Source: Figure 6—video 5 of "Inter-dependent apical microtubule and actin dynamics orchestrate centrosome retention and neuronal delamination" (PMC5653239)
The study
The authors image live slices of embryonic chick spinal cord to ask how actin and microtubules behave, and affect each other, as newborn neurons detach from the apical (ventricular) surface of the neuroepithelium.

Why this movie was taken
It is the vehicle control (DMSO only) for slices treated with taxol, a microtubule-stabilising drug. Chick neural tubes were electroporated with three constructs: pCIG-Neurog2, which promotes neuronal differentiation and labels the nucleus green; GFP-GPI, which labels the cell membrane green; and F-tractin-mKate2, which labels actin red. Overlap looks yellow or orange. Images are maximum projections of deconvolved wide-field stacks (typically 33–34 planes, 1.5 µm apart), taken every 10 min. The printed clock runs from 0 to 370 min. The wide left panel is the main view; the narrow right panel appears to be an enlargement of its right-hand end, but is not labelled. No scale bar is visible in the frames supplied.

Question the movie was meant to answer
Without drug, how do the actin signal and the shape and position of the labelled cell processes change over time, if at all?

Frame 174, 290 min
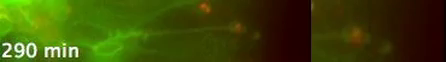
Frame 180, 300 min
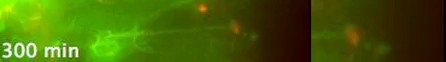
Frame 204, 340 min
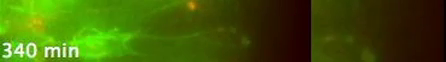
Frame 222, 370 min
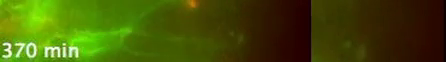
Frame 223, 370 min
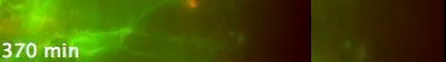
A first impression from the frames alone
The actin focus disappears in place instead of travelling back with the process or remaining on the bead. Seen: at 300-310 min the focus lies basal to the small GFP bead. By 320 min most of it is gone while the neighbouring actin spot stays bright, leaving two faint beads. Neither the distal bead nor the later shaft end carries a comparable focus. Inference: the abscission actin may disassemble within one 10-min interval as the cut is made, or just before it, rather than being inherited by either side. A contractile structure that disassembles as it closes, as in cytokinesis, is a possible analogy.

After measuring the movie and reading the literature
Actin spot vanishes as a newborn neuron detaches
In the one control cell followed here, the bright actin spot at the tip of a detaching newborn nerve cell fades over about an hour and then nearly vanishes, leaving a faint trace, as the paper itself reports.

Newborn chick neurons cut off the tip of their apical process and withdraw. The first reader saw the actin spot in one control cell vanish near 310-320 min, apparently inherited by neither side.

What cannot be tested comes first. These are compressed projections every 10 min, without z-data or a block of filament disassembly. So the cause of the loss, and its order relative to the membrane cut, remain open.

The loss itself is real in this one cell. Tip red fell from 1162 to 425 between 310 and 320 min while the neighbouring spot did not fall, and red dropped faster than membrane green. This was the tip's largest one-step fall, larger than any in the neighbour or in a taxol-treated cell. The small bead never carried a focus.

Several results go against the wording. About 61% of the 250-min peak was already gone by 310. Faint red, roughly a tenth of peak, stays at tip and bead. The gap to the endfoot had widened earlier, and much of the remaining motion is shared drift. The shaft end first recedes at 340, but a possibly severed bead and renewed extension at 350 make later tip values uncertain.

The authors label this same cell as withdrawing, with an abscised particle, at 4 h 30 min and the spot still bright. On that reading actin outlived the cut by at least 40 min, the opposite of vanishing as the cut is made. Their Figure 4C shows microtubules likewise lingering on a withdrawing tip.

In the only other abscission movie with an actin marker, signal at the site fell from 4106 to 232 in one step, with a weak remnant of 1298 on the withdrawing tip. So final loss is seen in 2 of 2 abscising cells, and not in the 1 taxol cell, which stayed attached. But the taxol spot fell from 3428 to 1167 and recovered, and the video 1 spot more than halved and rebounded while attached. A partial decline is therefore not evidence of an early start to disassembly, and I have lowered that reading.

The source paper reports the event outright: actin was 'rapidly lost from the withdrawing cell-process' (12 cells). It plots it, shows this cell, summarises it in Figure 10 and compares cytokinesis. Cofilin-1 and MICAL1 work in cytokinesis is analogy only. What remains is a finer time trace of one cell. I rate it low.

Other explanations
1. Defocus or leaving the imaged volume, about 0.1. For: tip green also falls; no z-data. Against: red falls faster than green, shaft and endfoot stay visible.
2. Bleaching or display scaling as main cause, about 0.03. For: dips at 290 and 310. Against: neighbour stays bright.
3. Carried back with the process as main fate, about 0.1. For: weak red rides back on the tip in video 1. Against: in both cells the remnant is only about a tenth of earlier signal.
4. Shed with the particle, about 0.03. Against: bead red is 30-330, red/green about 1 or below from 320.
5. The cut came before the loss, so actin outlived it, about 0.45. For: the authors mark a withdrawing process and abscised particle at 4 h 30 in this cell with the focus bright; Fig 4C shows a microtubule cap still on a withdrawing tip over 20 min after its particle separates. Against: the shaft end recedes visibly only at 340. The other cell's endfoot beside the site prevents a decision.

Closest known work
Nearest, opened: PMC5653239 (source). Same event, same movie, quantified in 12 cells. What differs: 30-min bins, and loss placed after abscission. What is left as new: only a 10-min trace in this one cell and the low actin on the bead.
PMC4066580 (Das and Storey 2014; attempted, not in the open collection): the source says it reported the same actin dynamics; not read.
PMC10908825 (passages opened): HeLa cytokinesis; transient branched actin disappears with the microtubule cut, through Cofilin-1. Different process.
PMC5331220 (passages opened): MICAL1 clears F-actin in cytokinetic abscission. Analogy only.
PMC7892903 (passages opened): review of abscission by constriction; actin's fate not in the passages read.
PMC7252506 (keyword passages opened): cilium remnants after abscission; no actin account found by that search.

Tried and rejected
Held or spliced frames (collapsed). Bleaching and scaling (neighbour, background). Transfer to bead or tip. Nearby redistribution (band total; threshold-limited). Drift. Single-step falls compared with neighbour and taxol tip: final drop stands out, gradual decline does not. Shaft continuity profile: recession first at 340 but not monotonic. Cytokinesis analogy as a new idea (already in Discussion). Not possible here: 3D check, faster sampling, disassembly block, source-data check.

